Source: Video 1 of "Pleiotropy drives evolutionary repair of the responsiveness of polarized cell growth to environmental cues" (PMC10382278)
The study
The authors ask how the network that sets cell polarity in Saccharomyces cerevisiae (W303, haploid) is coupled to environmental signals. They compare wild type, a strain lacking BEM3 and NRP1, and lines evolved in the laboratory, and film cells during a change of carbon source.

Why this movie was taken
To watch cells through an imposed shift from glucose to ethanol. Cells are trapped in a microfluidic chamber under constant flow of synthetic complete medium; after 8 h of imaging the inlet changes from 2% dextrose to 3% ethanol. Brightfield, 60x objective, one panel, no fluorescent marker. The printed clock runs from 0 to 2700 min; 136 frames imply about 20 min per frame. If the clock starts with imaging, the switch is at 480 min. Scale bar 10 µm. The file has no strain label: by file order it is probably the wild type, but another strain, such as an evolved line, cannot be excluded.

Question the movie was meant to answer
How do growth, budding and cell size behave before and after the change from glucose to ethanol?

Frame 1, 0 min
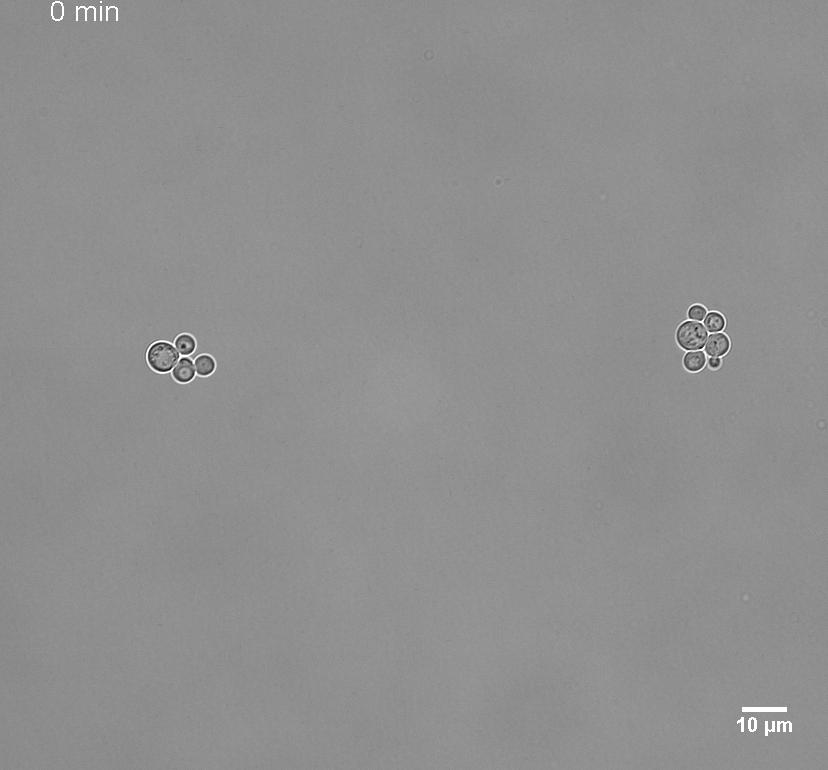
These are haploid budding yeast, which multiply by concentrating active Cdc42 at one patch of the cortex, aiming actin cables and secretory vesicles there, and growing a bud that later separates as a daughter. A daughter is born smaller than its mother and normally must grow before it commits to its own bud at Start, so nutrients set both growth rate and budding rhythm. On glucose, yeast mainly ferment even with oxygen present, and glucose represses many respiratory genes. Ethanol can only be respired, and making sugars from it requires gluconeogenesis and the glyoxylate cycle. The planned switch, probably at 480 min, therefore asks whether cells can rebuild metabolism and still grow, polarise and bud.

For now the cells should be in glucose. Two founder groups, of four and about six cell bodies, sit far apart with empty chamber between them, so crowding is negligible. In each, one large cell about 7 µm across, with a granular, probably vacuolated interior, touches bodies of 4–5 µm, as expected of an older mother with younger relatives. A body under 3 µm in the larger group is probably a growing bud, suggesting active division. A single brightfield frame cannot show which pairs are still connected, or how fast they grow.

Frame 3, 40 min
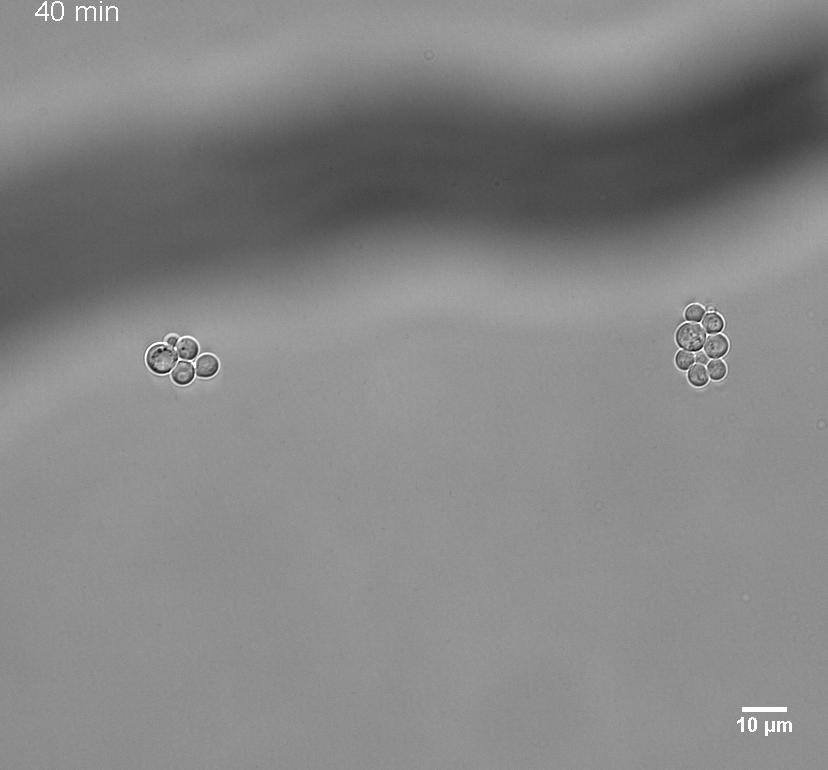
Both groups are growing by budding, with secretion and wall synthesis concentrated in small new compartments while the large mothers hardly change size. In the larger group, the bud that was under 3 µm reaches about 4.5 µm, supporting the earlier reading. A second bud, absent at 0 min, emerges beside the large mother by 20 min and is also about 4–4.5 µm by 40 min, pushing the cell below outward. A smaller body then fills the gap between them, and a tiny bud appears at the opposite end, giving about nine bodies from six.

The smaller group makes one new bud, wedged between the large cell and its neighbour; its outermost cell enlarges slightly, as expected of a young cell growing toward Start. Unsynchronised emergence suggests each cell follows its own cycle. Bud parentage and completed division remain unresolved. The broad blurred shadow is out of focus, and the cells beside it show no visible disturbance.

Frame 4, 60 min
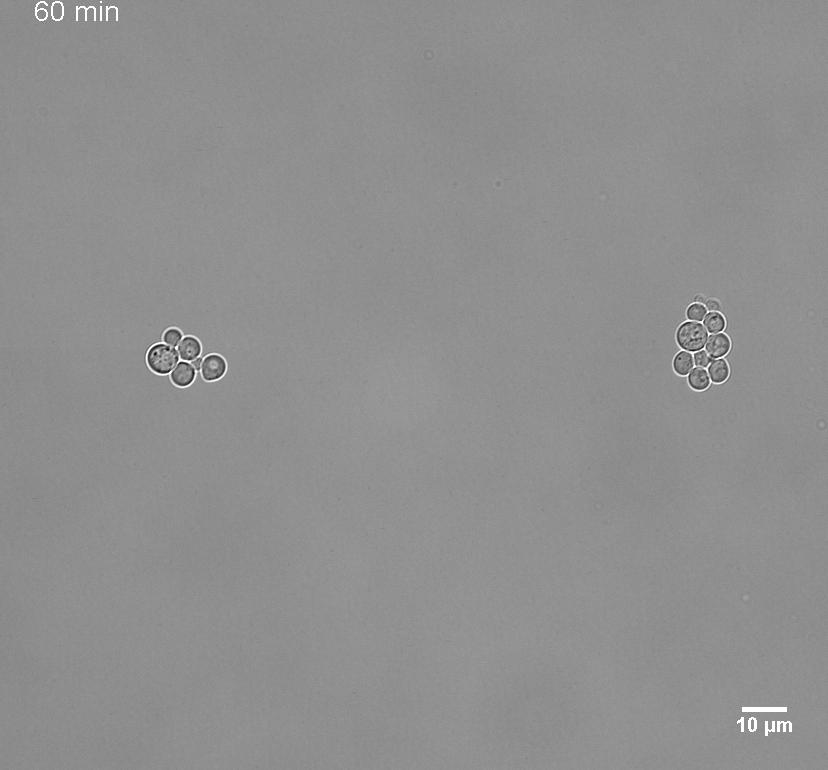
Growth is still going mainly into buds, and two more cells appear to have passed Start. In the smaller group, the bud beside the large mother widens from under 3 to about 4 µm, roughly a threefold gain in volume in 20 min if it is near spherical. The mother barely changes, consistent with polarised secretion delivering membrane and wall enzymes to the bud.

The outermost cell, which had been enlarging, reaches nearly 6 µm, and a new bud of about 2 µm now sits between it and its neighbours. That cell is the likely parent, having probably reached the size needed for Start, but a neighbour could also have made the bud. Its expansion probably helped push the outermost cell away.

In the larger group, the tiny end bud grows to about 3 µm and another emerges beside it. The body in the central gap also enlarges, becoming angular where its neighbours confine it, while the lower cells swell slightly. Counts rise to about six and ten bodies, buds included, as expected for unsynchronised growth on glucose.

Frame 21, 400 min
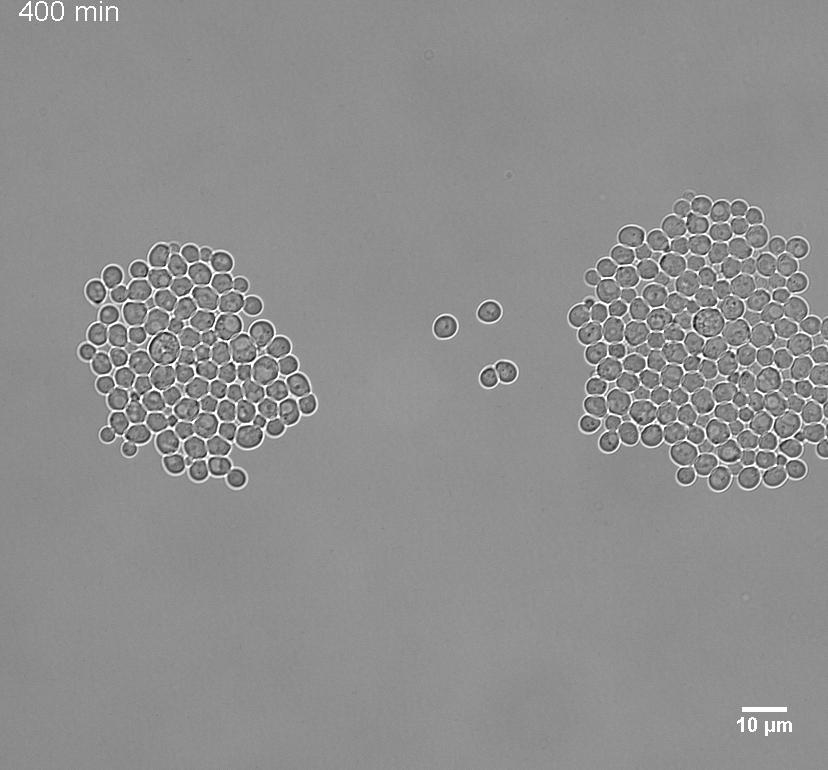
Both microcolonies are in sustained, near-exponential growth, the glucose baseline against which ethanol can be judged. The smaller group rises from about 6 bodies to roughly 95 and the larger from about 10 to at least 150, with some cells now beyond the field. Both imply a doubling time near 85–90 min, buds included. Similar rates despite different starting numbers suggest nutrients are not yet limiting; small bodies deep inside as well as at the rim fit continued budding throughout.

The large granular mother in the smaller colony stays near 7 µm while most relatives are 4–6 µm, so biomass is going mainly into new cells. Daughters remain packed, largely in one layer, and growth pressure pushes colony edges outward and flattens interior cells into polygons.

Between the colonies, a newly arrived budded cell, probably carried by flow, enlarges its bud to about 4 µm within 60 min. Two further cells appear nearby, fully sized, so they probably also drifted in; colony counts exclude them.

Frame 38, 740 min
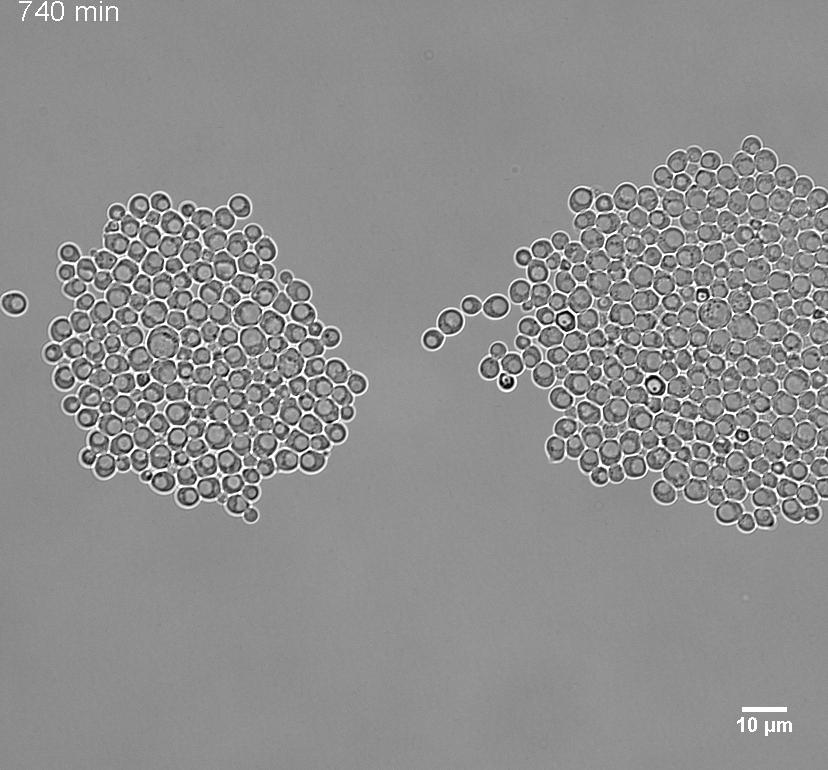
The colonies stop growing within one frame of 480 min, as expected when fermenting cells lose glucose before they can respire ethanol. The smaller colony's area rises about 9% from 460 to 480 min but only 0.2% by 500 min, and by just 2% more over the next four hours; small buds, including one at its lower tip, stay the same size. The isolated cells stop too, which argues against crowding, and the arrest fits the planned 8 h switch, so the clock probably starts with imaging.

From about 480–500 min many cells also show one smooth, round vacuole surrounded by darker cytoplasm, clearer by 620 min. Focus may add contrast. In other work, glucose loss disassembles TORC1 within an hour (PMC4686425) and spreads actin patches into mother cells, although cables can persist (PMC5349148); the vacuoles seen here probably fused or swelled as growth signalling fell. Cells look rounder and less tightly packed, probably from slight volume or turgor loss.

A few cells turn dark and shrunken. One in the smaller colony, dark at 680 min, is pale and granular by 740 min, suggesting lysis. Most stay intact: arrest, not mass death.

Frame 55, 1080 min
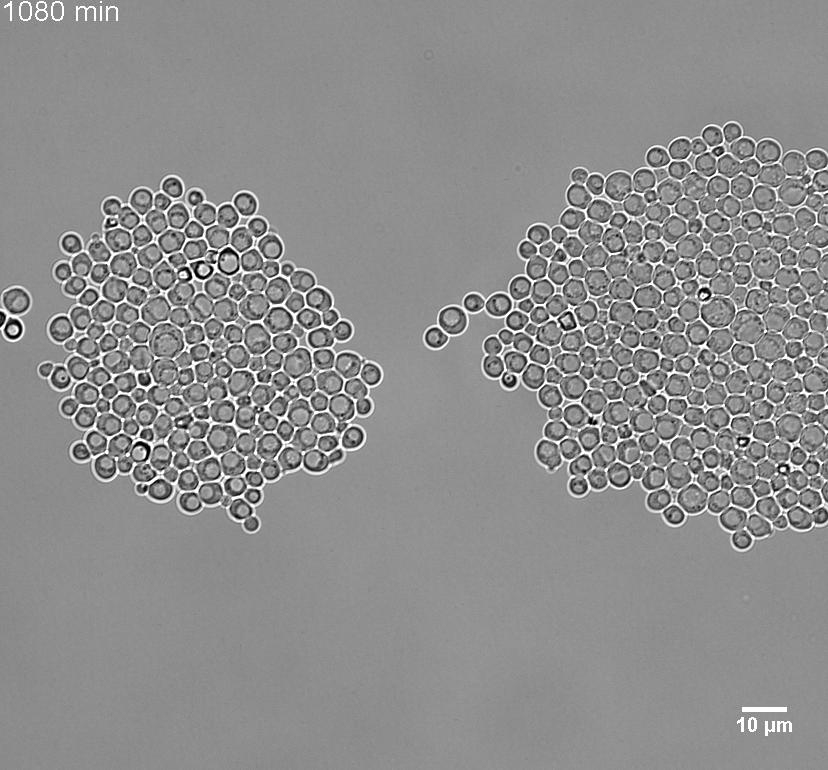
Growth returns mainly as enlargement, but a few buds have also restarted. Little changes until about 860 min; by 1080 min both colonies are roughly 8% taller, against a doubling every 85–90 min on glucose. The isolated cell beside the smaller colony widens from about 5.5 to 6.5 µm without a clear bud, and a cell in the chain by the larger colony also swells, so crowding relief is not needed. On the smaller colony's lower rim, a nub of about 1 µm that had not changed since at least 740 min starts to lengthen near 1000 min and is almost 4 µm long by 1080 min. It is probably a bud stalled by the switch, so polarised secretion can resume in some cells.

Neighbours press into polygons again, suggesting recovered volume or turgor. Probably the cells are inducing respiration and gluconeogenesis, while low G1 cyclin activity delays new Starts and most growth is spread around the cortex. Large vacuoles persist, so some enlargement may be vacuolar swelling. Recovery is uneven: the small body at the smaller colony's tip hardly grows.

Scattered cells still darken or shrink, including a cluster near the smaller colony's top and three on its outer rim by 1020 min, probably dying. Most remain intact.

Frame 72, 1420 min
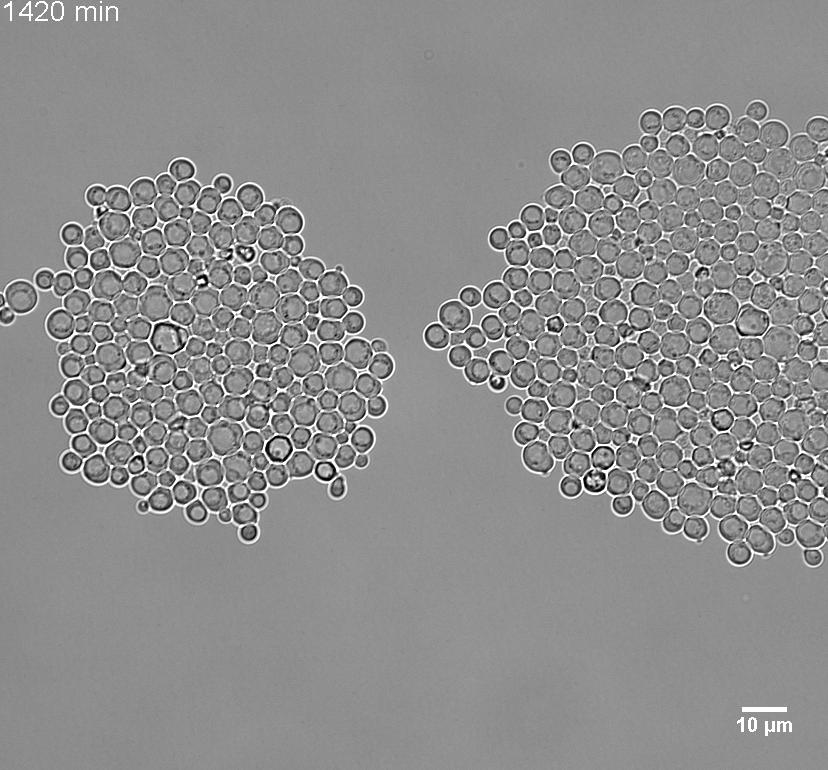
Budding is slowly spreading, though most growth is still enlargement. On the smaller colony's rim beside a large cell, a tiny nub already present before 1080 min begins to swell by 1180 min and is nearly 3 µm by 1300 min; on glucose, buds passed that size within 20–40 min. Another small body emerges at the lower rim by 1260 min and a tiny bud appears higher up by 1420 min. Some cells can therefore pass Start or restart a stalled bud and refocus Cdc42, but the long pause and slow bud growth probably reflect limited biosynthesis on ethanol.

Both colonies gain only about 8% in height. The isolated cell and the large chain cell reach about 7.3 µm without clear buds, so size alone does not trigger Start here. Vacuoles fill much of many cells, so swelling may still contribute.

Death remains patchy. A large granular cell inside the smaller colony, possibly its founder mother, abruptly becomes dark-edged and angular between 1300 and 1340 min, suggesting collapse; others follow in both colonies by 1420 min. A body newly bridging the isolated cell and colony appears fully sized, so it probably drifted in.

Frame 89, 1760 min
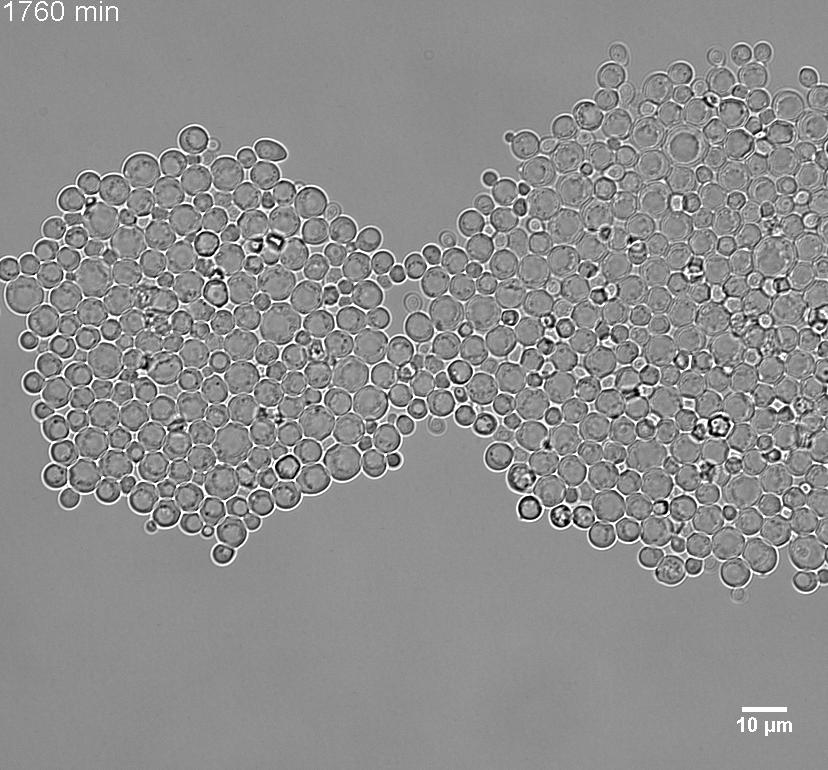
Growth on ethanol now includes widespread budding, so polarised growth is returning across the population. The smaller colony gains about 14% in height and the larger about 20%, against 8% over the previous 340 min, with faster outward growth after about 1540 min. The tiny bud high on the smaller colony's rim passes 3 µm within about 60 min, so the slow bud described earlier was not typical. Small bodies appear at both facing rims, and the colonies touch by 1640 min. Respiration and gluconeogenesis probably now supply enough precursors for more cells to pass Start.

Cells also keep enlarging: the formerly isolated cell reaches about 8 µm and the largest about 9 µm, though vacuoles may account for part of this. Faint bodies on rims are probably buds above or below focus, so outlines underestimate growth.

Death continues, most densely in the larger colony. The smaller colony's large collapsed cell breaks into granular remnants by 1600 min, supporting lysis.

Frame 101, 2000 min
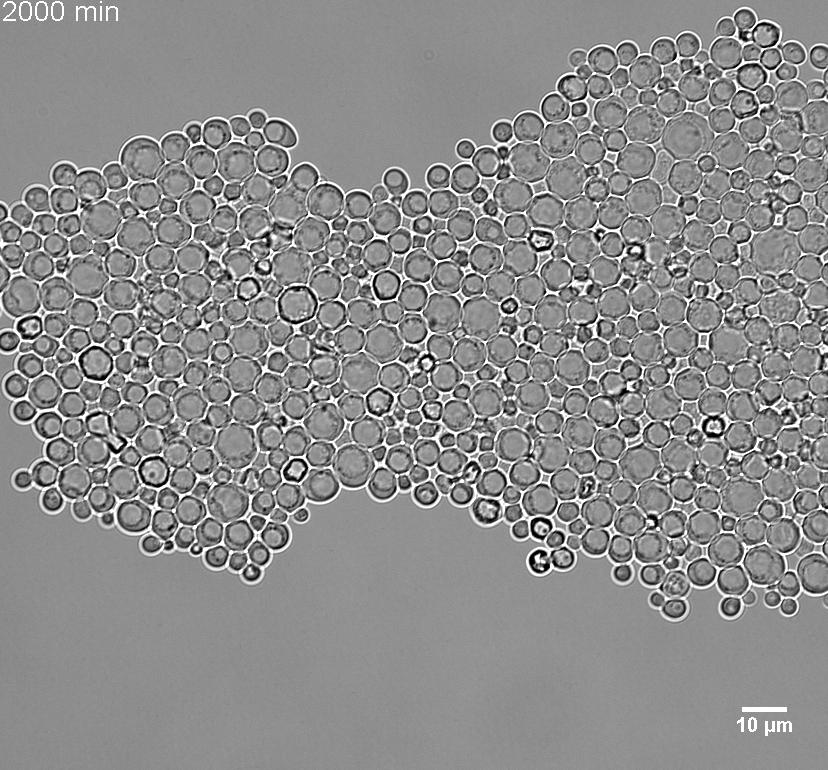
The population is now growing steadily by budding on ethanol, with two cell fates diverging: some cells keep making small daughters, while others swell. Small new bodies appear along both rims, at the smaller colony's lower tip and beside the elongated cell at its top, so polarised secretion is repeatedly restarting. Budding and pushing from both sides close the last gap by about 1840 min, and the bridge widens from roughly 35 to 70 µm. Colony heights gain only about 8%, but growth into the bridge and beyond the field makes this an underestimate.

The largest cells in the larger colony reach about 11 µm, up from about 9, beside bodies of 2–4 µm. These giants probably add volume, partly vacuolar, while delaying Start or failing to polarise; hidden buds cannot be excluded.

Great size does not guarantee survival: one 8–9 µm cell in the smaller colony becomes sharply dark-edged by 1920 min and another by 1880 min, probably dying, although focus drift also darkens outlines.

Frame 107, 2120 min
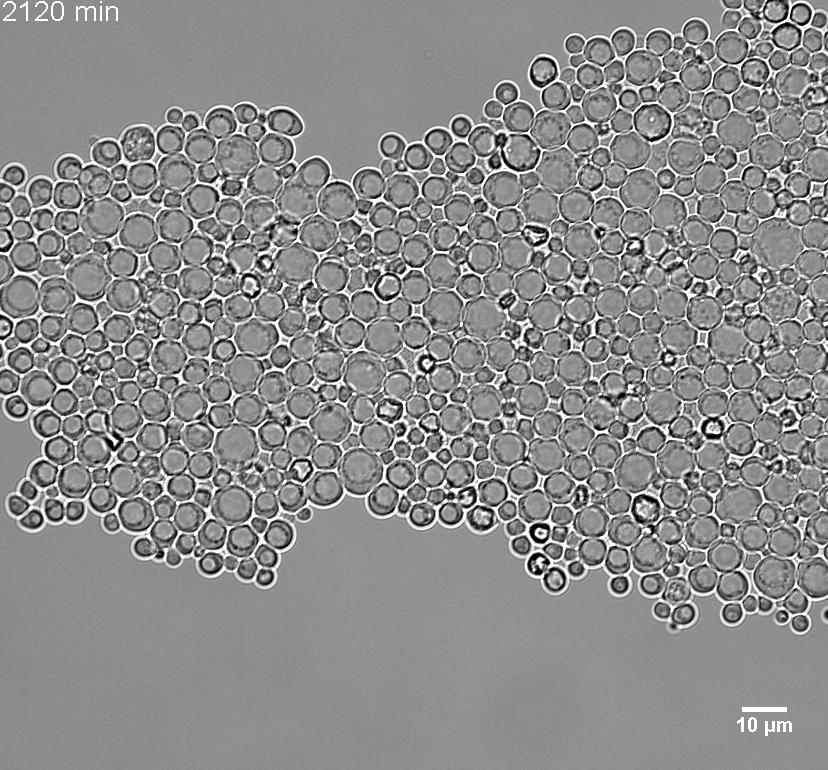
Swelling is now ending in lysis for some of the largest cells, while smaller neighbours keep budding. An 11 µm giant in the larger colony turns dark-edged by 2100 min and is granular remnants by 2120 min. A roughly 9 µm rim cell on the smaller colony, still smooth at 2100 min, becomes a shrunken granular body within the same 20 min. The 8–9 µm dark-edged cells noted earlier also disappear, one by 2100 and one by 2120 min, supporting the reading that they were dying. Two further large cells turn dark in the larger colony.

Probably membrane or wall integrity fails: at equal turgor, wall tension rises with radius, so enlargement without budding may itself be risky. Metabolic damage or ageing could equally be the cause, and several giants remain intact.

Neighbours close into the vacated spaces, so the slight outline expansion understates new growth. Small bodies accumulate at the lower rims, including a tiny bud below the larger colony, showing that polarised growth continues.

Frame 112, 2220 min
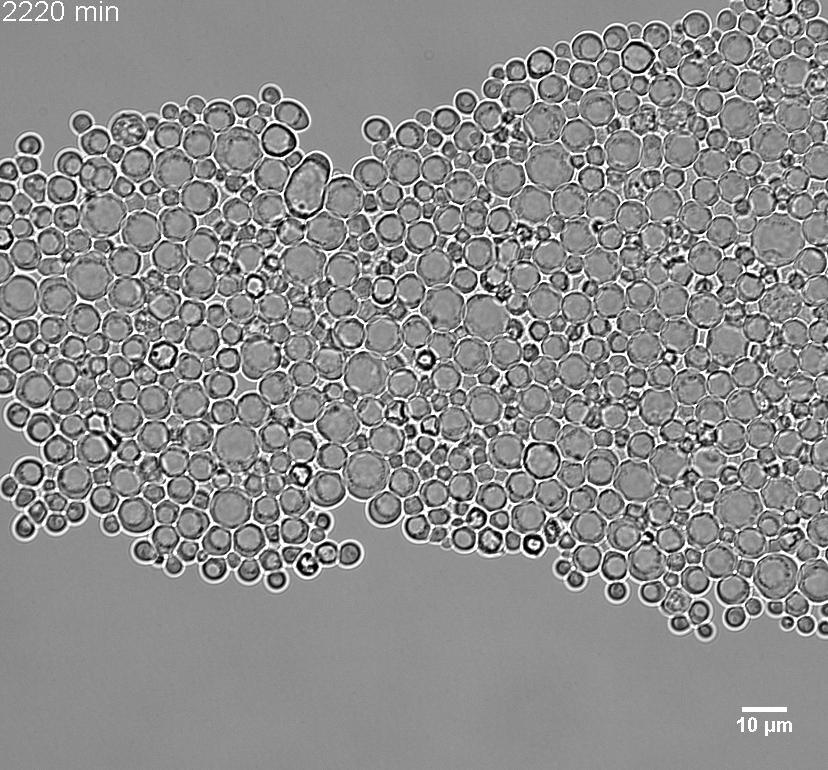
Budding and lysis continue side by side, so net growth on ethanol is what remains after steady losses. The tiny bud below the larger colony grows to roughly 4 µm in 100 min, and a small body emerging beside the elongated cell on the smaller colony's top by 2160 min reaches a similar size, showing sustained polarised secretion.

Large cells keep failing. One about 7 µm across inside the larger colony becomes dark-edged by 2140 min and is gone by 2180 min, while another of about 8 µm turns dark at 2220 min. The largest, about 12 µm, remains intact, so size alone does not determine death.

At the upper notch, a large cell and the smaller one against it give way by 2180 min to a dark-edged oval about 14 µm long. This may be a failing mother with a large bud, or overlapping cells; brightfield cannot decide.

Dark granular cells leave the larger colony's lower rim as similar ones appear on the smaller colony's, probably carried by flow, so this added outline is not growth.

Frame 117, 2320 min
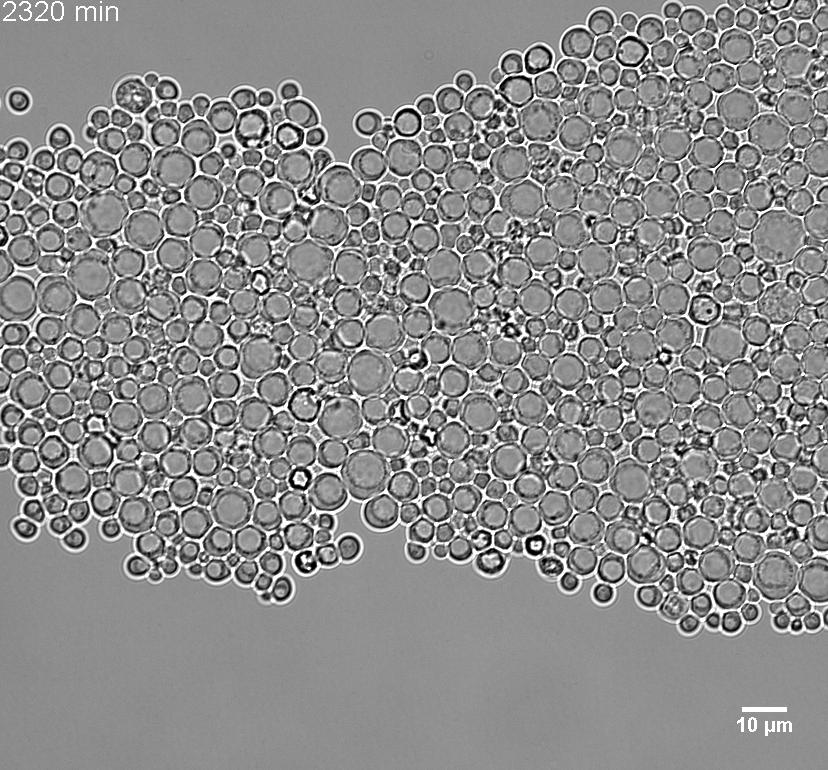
Lysis is now removing the largest cells faster than in earlier intervals, so swelling on ethanol is often a dead end while smaller cells sustain the population. The dark-edged oval at the upper notch collapses to a thin remnant by 2240 min; because it failed as one unit, a single cell or a still-connected mother and bud now seems likelier than overlapping cells. An 11 µm giant in the larger colony, smooth at 2240 min, is dark-edged by 2260 and fragments by 2300. A 10 µm neighbour disappears by 2260 with no dark stage caught, so final failure can take under 20 min. Near the smaller colony's top, a granular giant probably shrinks into the dark-edged body seen at 2320 min. The 12 µm cell persists.

Neighbours fill the gaps, yet the upper rims still advance by about 3 µm and small bodies remain common there, consistent with continued budding. The lone cell above the smaller colony drifted in.

